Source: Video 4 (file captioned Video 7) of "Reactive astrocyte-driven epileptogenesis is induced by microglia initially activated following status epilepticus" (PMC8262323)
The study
The authors use pilocarpine to induce status epilepticus (a prolonged seizure) in mice, and test what microglia and astrocytes contribute to later seizure susceptibility, including through astrocyte calcium signalling.

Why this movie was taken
It is one of several drug tests on astrocyte calcium signals. It shows an acute hippocampal slice, CA1 stratum radiatum, from a Glast-CreERT2 flx-GCaMP3 mouse about 4 weeks after status epilepticus. Astrocytes express the calcium sensor GCaMP3 (grey, brighter when calcium rises), imaged by two-photon microscopy. Left panel: before the drug; right panel: after 2-APB (100 µM), a membrane-permeable IP3 receptor antagonist. According to the methods, drugs were applied for 10 min and activity was then recorded for 10 min. No clock is printed and the frame interval is not stated. Scale bar 20 µm.

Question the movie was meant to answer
Does astrocyte calcium activity in these slices differ before and after 2-APB, and if so, how?

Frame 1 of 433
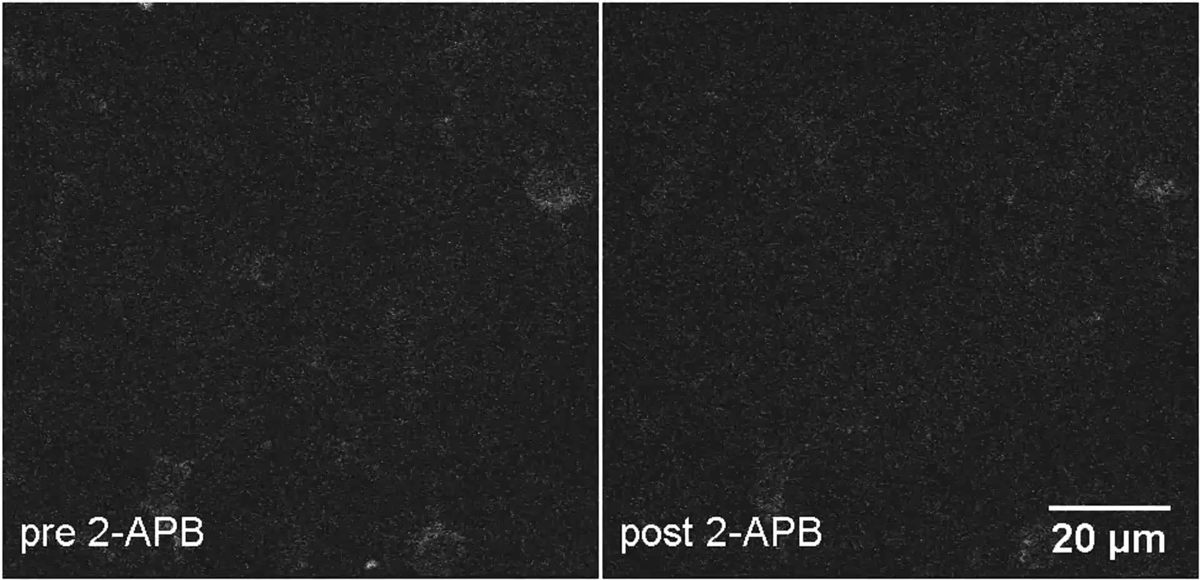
Astrocytes in CA1 stratum radiatum are close to calcium rest in this first frame, both before and after 2-APB. Each astrocyte has a soma of roughly 10 µm, branches, and a mesh of fine processes wrapping synapses and vessels. In other work, transmitters and purines acting on Gq-coupled receptors make IP3, which opens IP3 receptors (chiefly type 2 in astrocytes) on the endoplasmic reticulum. Calcium-induced release then spreads the rise, and SERCA pumps clear it over seconds; fine processes also admit calcium across the plasma membrane. GCaMP3 is dim at resting calcium, so the mostly dark tissue is expected and does not mean that astrocytes are absent.

A few somata show faintly, the clearest at the same position in both panels, which suggests the same cells were imaged twice. That soma and a few other patches look slightly brighter before the drug, perhaps from higher calcium, but bleaching or focus drift could do the same. Tiny bright spots before the drug may be local process signals; one frame cannot tell.

The test is whether these astrocytes, four weeks after status epilepticus, need store release for their activity. 2-APB also affects store-operated entry, TRP channels and gap junctions, so a loss of signals would not implicate IP3 receptors alone.

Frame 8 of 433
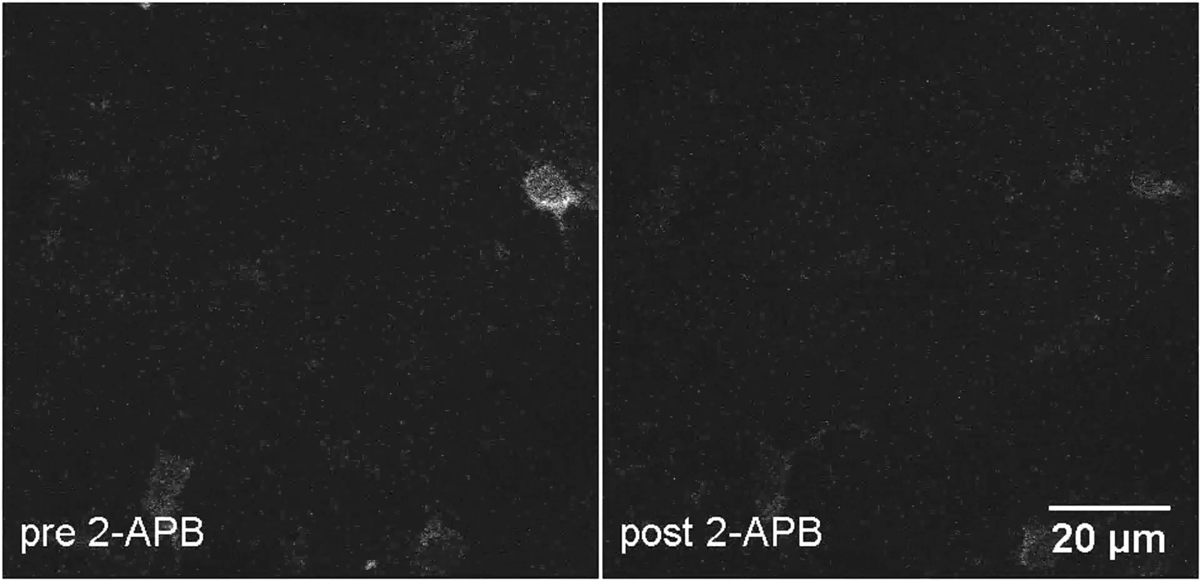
Before the drug, one astrocyte goes into a calcium rise that fills its soma and the base of its branches. GCaMP3 climbs slowly in this soma over several frames, then jumps in the latest one, with a main process lit for several micrometres and a thinner one faintly visible on the opposite side. A slow foot followed by a steep upstroke fits IP3 receptors recruiting one another through calcium-induced release, although entry across the plasma membrane could also contribute. The signal is strongest in the cytoplasm where the process leaves, and weaker over the centre, probably because GCaMP3 is largely kept out of the nucleus.

Neighbouring somata change little, so this is a single-cell event and not a tissue-wide wave, and focus drift is an unlikely cause. After 2-APB, the matching soma stays dim and only a faint branch shows on another cell. Astrocytes signal intermittently, so this short silence does not yet show a block.

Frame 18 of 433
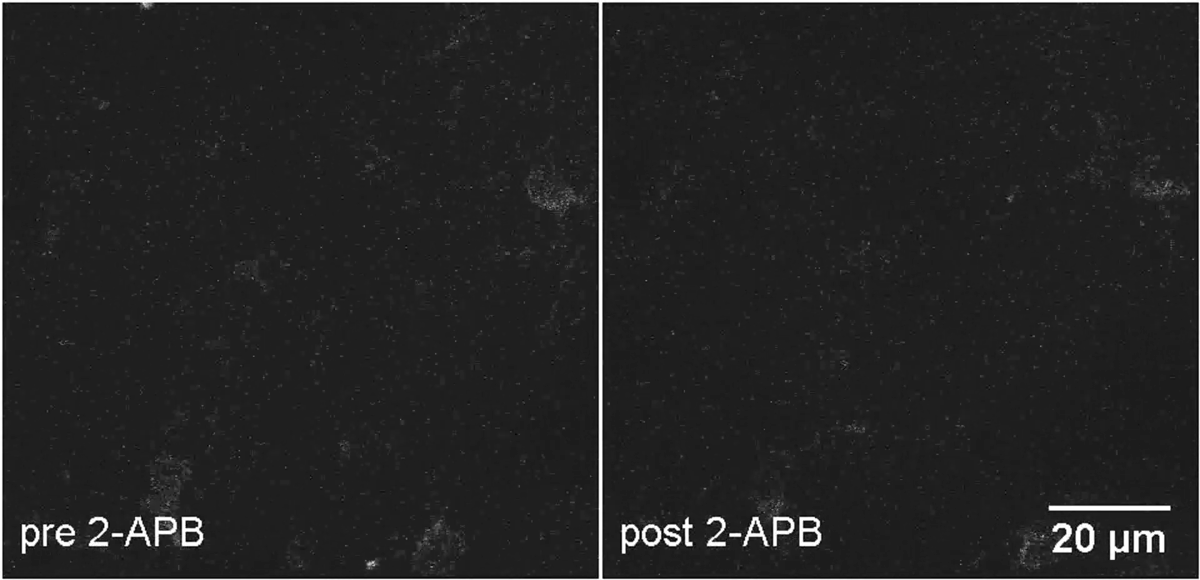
The astrocyte that fired before the drug completes its calcium transient and returns most of the way to rest. GCaMP3 stays high in the soma for a few frames while the rise reaches farther along the thinner process, roughly 15 µm from the cell body, and a faint haze of finer branches appears around the soma. The signal then drops steeply and fades more slowly, leaving a dim crescent of cytoplasm and little process signal. The outward reach suggests that calcium release spread along the branch, or that calcium or IP3 diffused into it. The fall probably reflects IP3 receptors closing at high calcium, IP3 breakdown, and pumping by SERCA and plasma membrane pumps; GCaMP3's own unbinding may lengthen the tail.

A small patch about 12 µm away glows weakly during the transient and dims as it ends, so nearby branches take part. An elongated soma about 80 µm away rises slightly, twice, but no other soma follows with a comparable rise.

After 2-APB, the signals are weaker but not absent: a branch of the elongated cell's counterpart stays faintly lit, and a soma at the field's edge rises modestly and slowly for about 15 frames. No soma makes a steep upstroke, but one spontaneous event before the drug is still too few for comparison.

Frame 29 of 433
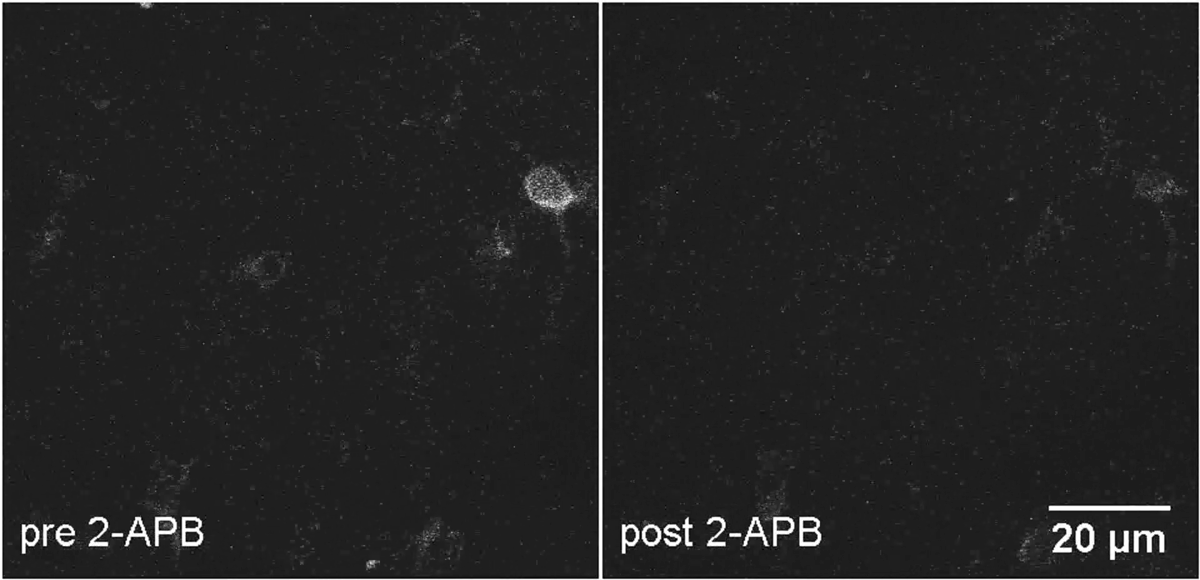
Before the drug, the same astrocyte fires again, twice, without fully returning to rest. GCaMP3 in its soma climbs to a modest peak within a few frames, sags, then rises higher, with the thin process lit again. Repeated rises suggest an oscillation: stores partly refill and IP3 receptors recover while some drive, such as sustained IP3 or renewed receptor input, persists.

Other activity now joins in. A smaller soma nearly 50 µm away brightens as a ring around a dark centre, consistent with a nucleus that excludes the sensor, then fades as the first cell reaches its higher peak. The patch about 12 µm from the first cell, which glowed weakly during the earlier transient, relights much more strongly and persists; it may be branches of another astrocyte or of this one. The distant soma rises almost together with the first cell, and no later than the nearer patch, which argues against a simple wave spreading outward; shared input or independent firing fits better.

After 2-APB, the matching soma and its thin branch remain faintly visible but show only flicker, so the contrast for this cell is growing.

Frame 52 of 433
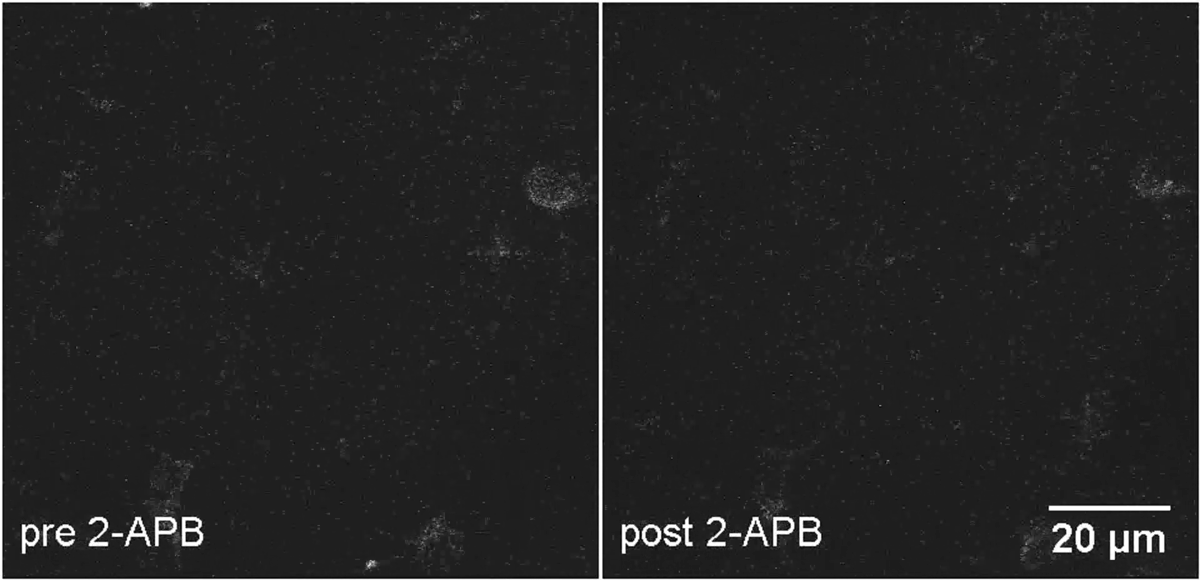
Before the drug, the first astrocyte's calcium falls from its second peak in steps. GCaMP3 holds near maximum in the soma for a few frames with the process base lit, drops partway to a plateau that lasts about six frames, falls again, and then rebounds briefly around frames 48 to 50. This is far slower than the recovery from the first transient. The plateau and rebound suggest that release or entry keeps renewing while pumps clear calcium, as expected if IP3 is falling slowly. By the end the process has faded, but the soma remains above its darkest level.

About 20 µm away, a branch-like stretch roughly 10 µm long flares and is nearly gone within some eight frames, just as the first soma begins to fall. This looks like a local process event, perhaps a microdomain, although its parent soma may lie out of focus. The nearby patch stays lit with short radiating branches, and the ring-shaped soma has faded.

After 2-APB, the matching soma only flickers, but a short branch stretch almost 40 µm from it switches on around frame 49 and stays lit. Its abrupt start suggests local calcium entry or residual release, although no soma has fired.

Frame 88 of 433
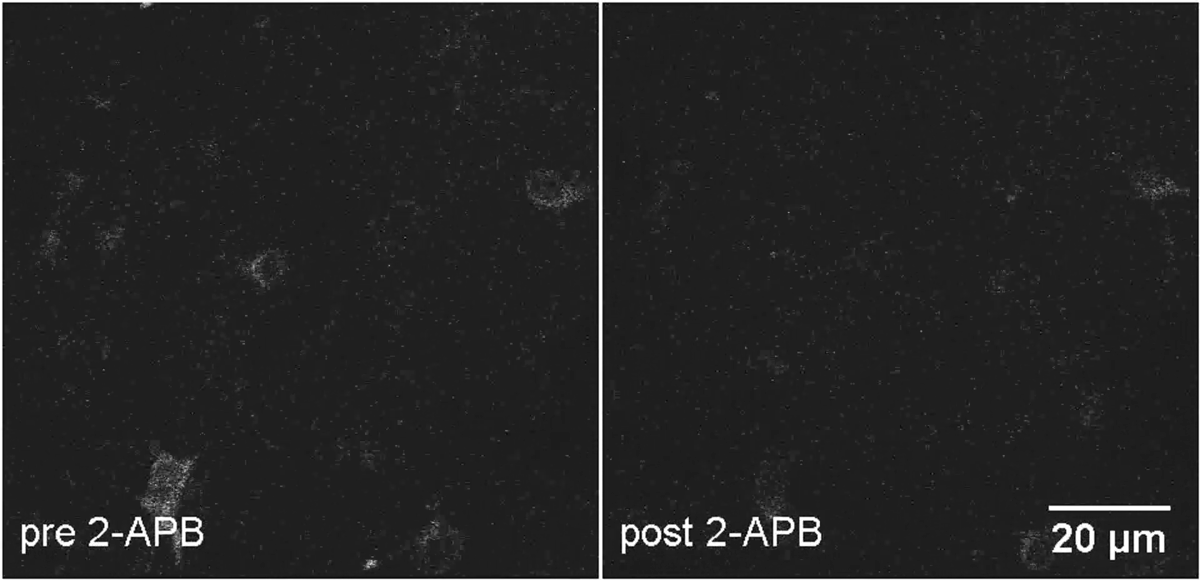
Before the drug, calcium activity shifts to other astrocytes as the first cell recovers. The first soma makes one more modest rise, peaking around frame 65, before settling with some calcium near its process base; the neighbouring patch goes dark. An elongated soma about 80 µm from it, only faintly lit until now, then brightens steeply over the last few frames, with GCaMP3 reaching the bases of its branches. The ring-shaped soma rises at about the same time, strongest on one side of its dark centre. These two cells are about 40 µm apart with no visible front between them, so shared input or coincidence is likelier than a wave.

After 2-APB, one astrocyte does signal. The soma at the field's edge, partly hidden by the scale label, climbs gradually over about eight frames, stays raised and has recovered by frame 78, without visible branch recruitment. It lacks the abrupt upstroke of the pre-drug cells. Incomplete block that slows IP3 receptor recruitment, or calcium entry, could produce such a slow, smooth rise. The branch stretch far from the first cell's counterpart stays lit throughout. Astrocytes are therefore quieter and slower, not silent.

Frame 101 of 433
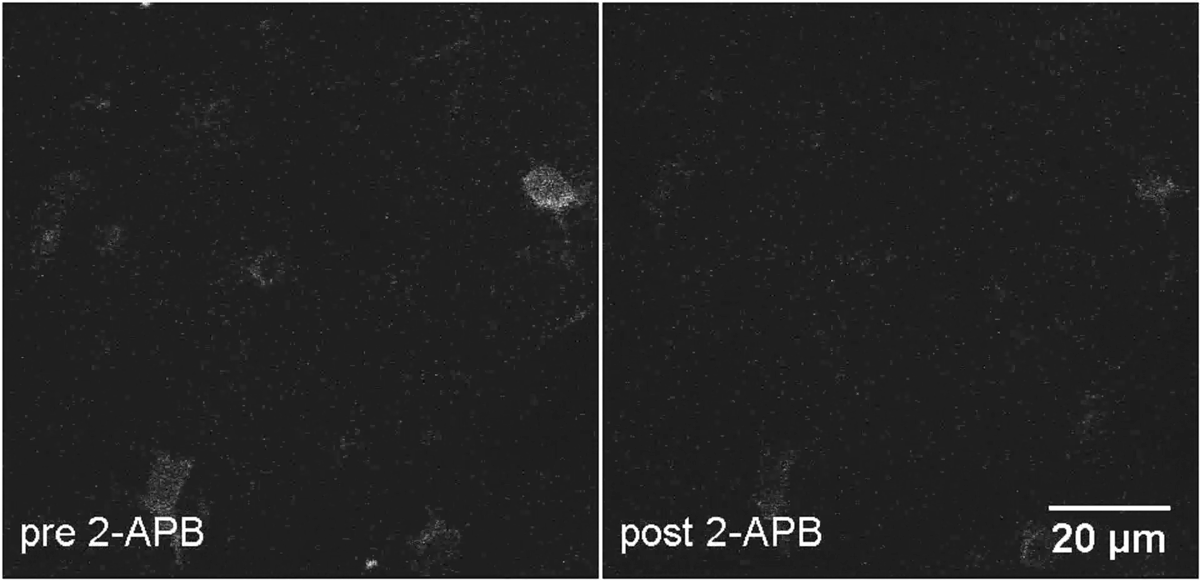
Before the drug, the first astrocyte fires again after its recovery. Its soma lifts slightly for a single frame, then GCaMP3 jumps and holds near a plateau, starting to climb again at the end. With almost no foot this time, regenerative store release remains a good explanation, although the trigger is not seen in the soma itself. Signal now covers the formerly dark nuclear region, perhaps from bright cytoplasm above and below the nucleus, and is strongest near the process base.

A patch of fine branches about 11 µm away lights some five frames before this jump and fades while the soma is still high. A thin process seems to link it to the soma at the peak. Activity may therefore have begun in the cell's own processes and helped trigger the soma, though a shared input could do the same. The patch lies beside the thin process, a few micrometres from the earlier neighbouring patch, which itself barely changes.

The elongated soma holds its rise, then dims, and the ring-shaped soma fades unevenly. After 2-APB, the matching soma only flickers, making its missed upstrokes more telling.

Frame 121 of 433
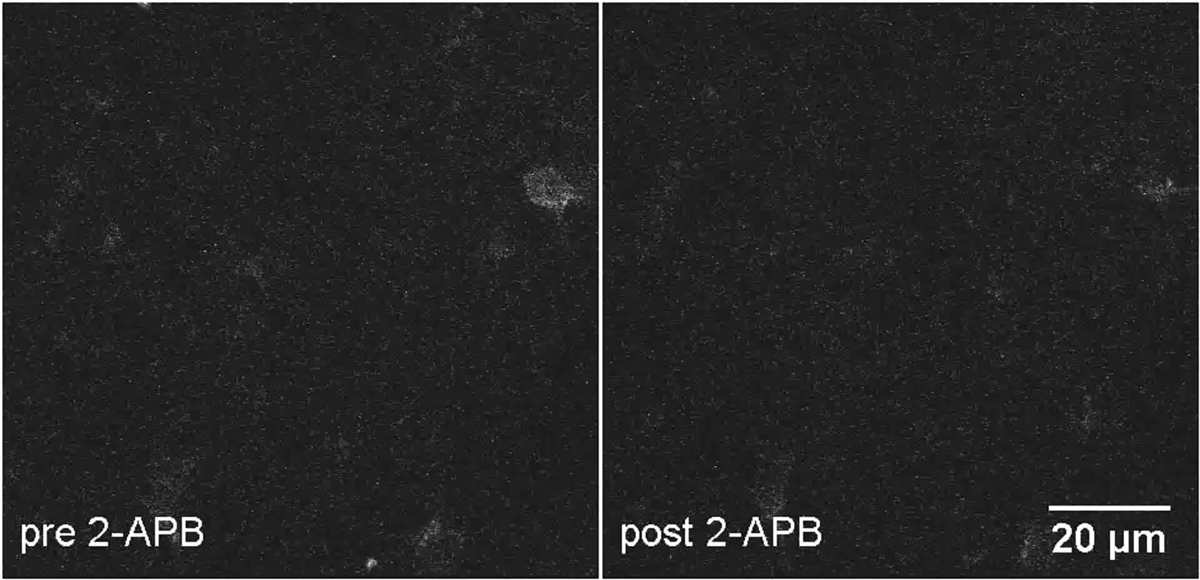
Before the drug, the first astrocyte's rise strengthens to its peak around frames 108 to 112 and spreads from the soma into its branches, then ebbs. GCaMP3 reaches roughly 20 µm along the thin process as the soma makes this second climb, and a short branch lights on the opposite side a few frames later. The far process dims while the soma stays bright, then partly relights before fading again. Thin branches probably clear calcium quickly because of their high surface-to-volume ratio, while continued release or entry sustains the soma. The soma then declines steadily over the last nine frames, and the patch about 12 µm away lights as it does so.

The elongated soma returns toward baseline with no renewed upstroke, and a branch-like patch nearly 40 µm from the first cell flares briefly on its own.

After 2-APB, the elongated cell's counterpart keeps a steady soma while one of its oblique branches lights along about 20 µm and is gone within about ten frames. This is the same branch that was lit at the start, so it is a recurring local signal. In other work, loss of IP3R2 reduces process events without abolishing those in fine processes (PMC8533159), so calcium entry is plausible, as is incomplete block.

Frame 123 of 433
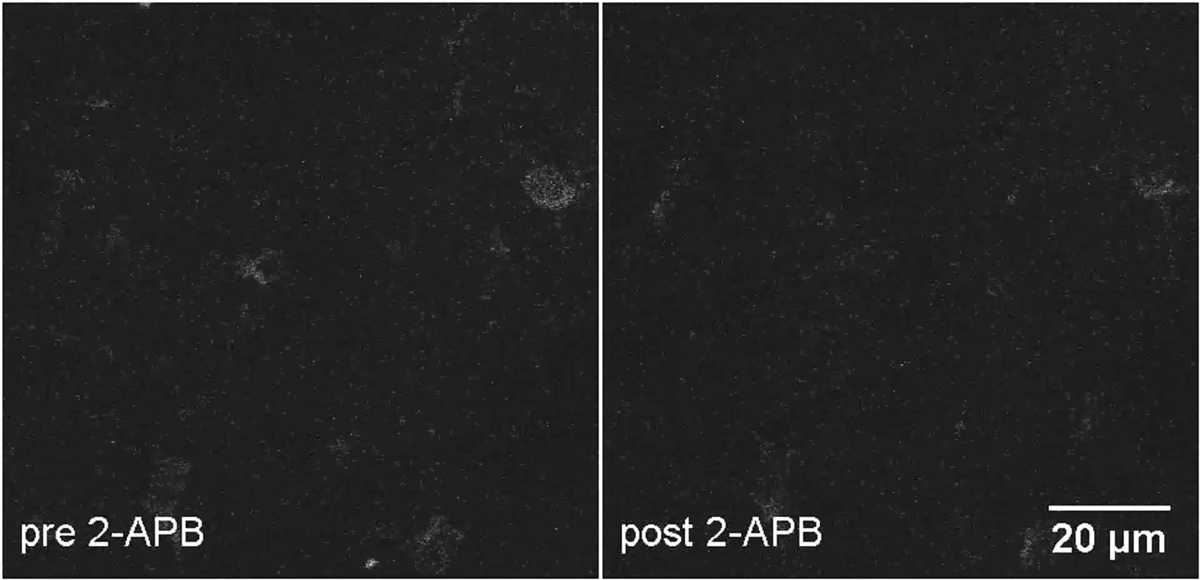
Before the drug, the first astrocyte keeps clearing calcium, and its branches reach rest before its soma. GCaMP3 drops at the process base, which had been the brightest region, and the thin process is nearly gone. The soma stays well above background with an even, grainy signal. This supports faster clearance in thin branches, and suggests that release at the process base is ending while calcium left in the larger soma volume is pumped out more slowly. The patch about 12 µm away also fades.

The ring-shaped soma, about 50 µm off, brightens modestly over these two frames, with short branch stubs. Its rise comes while the first cell is falling and no front is visible between them, so independent firing remains likely.

After 2-APB, a short branch segment of a few micrometres brightens at the opposite edge of the field from the matching soma, which does not fire. This may be another local process signal, but two frames barely separate it from flicker.

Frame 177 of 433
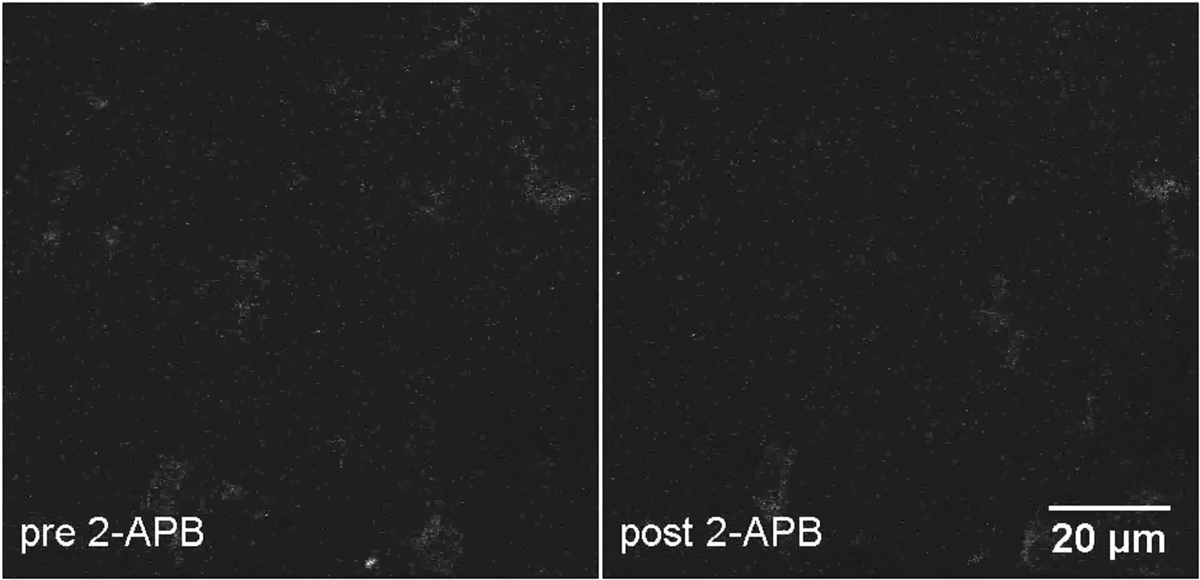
Before the drug, calcium activity flares in branches around the first astrocyte just before its soma fires again. The soma first settles to a dim cytoplasmic crescent. Then the patch about 12 µm away lights, along with a branching territory nearly 30 µm off at the field's edge, while the soma is still low. Some nine frames later the soma peaks, fine branches show between it and the edge territory, and the patch has become more diffuse. This second patch-before-soma order strengthens the idea that process activity helps trigger the soma, though shared input to several cells remains possible. Most of the signal is lost within another nine frames, leaving a weak crescent and one process. The ring-shaped soma fades meanwhile.

After 2-APB, the matching soma brightens modestly twice, with short-lived thin branches, and a separate branch stretch about 34 µm away stays lit for roughly 30 frames. "Only flicker" therefore no longer describes this soma: its calcium signalling looks weaker, not abolished. Incomplete IP3 receptor block or calcium entry could sustain it.

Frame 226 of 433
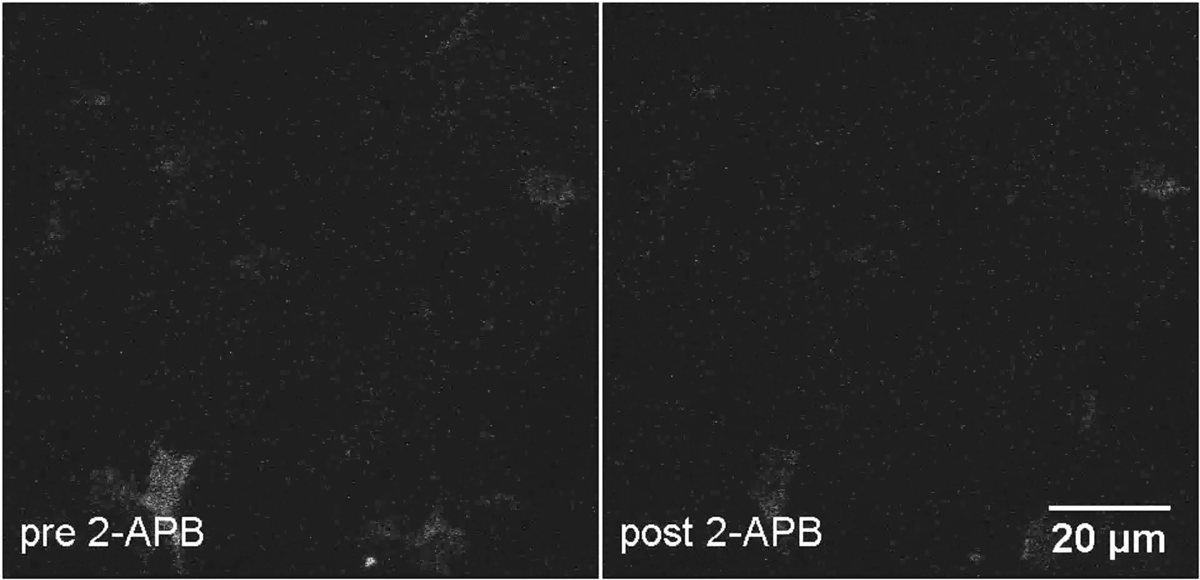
Before the drug, several astrocytes fire across the field, two of them almost together. The patch about 12 µm from the first cell flares twice. A branch territory far from that cell then brightens and spreads, and a small soma about 18 µm from this territory peaks around frame 206. A soma at the field's edge, about 60 µm from the first cell and over 90 µm from the small soma, rises within a frame of it and drops within three. No front could be seen crossing that distance, so shared input or coincidence fits better. The edge cell soon fires again, higher and longer, with a process lit for roughly 12 µm, so it also oscillates; as it falls, it leaves short side branches, and the elongated soma makes a new upstroke with fine branches lit beside it. The first astrocyte holds only modest somatic calcium, probably between oscillations.

After 2-APB, the matching first and elongated somata stay faint without an upstroke. The edge cell's counterpart, partly covered by the scale label, rises slightly around frames 181 to 188, and the long-lit branch stretch about 34 µm from the first soma's counterpart finally fades. Somatic firing is therefore sparser and weaker, while slow branch signals persist.

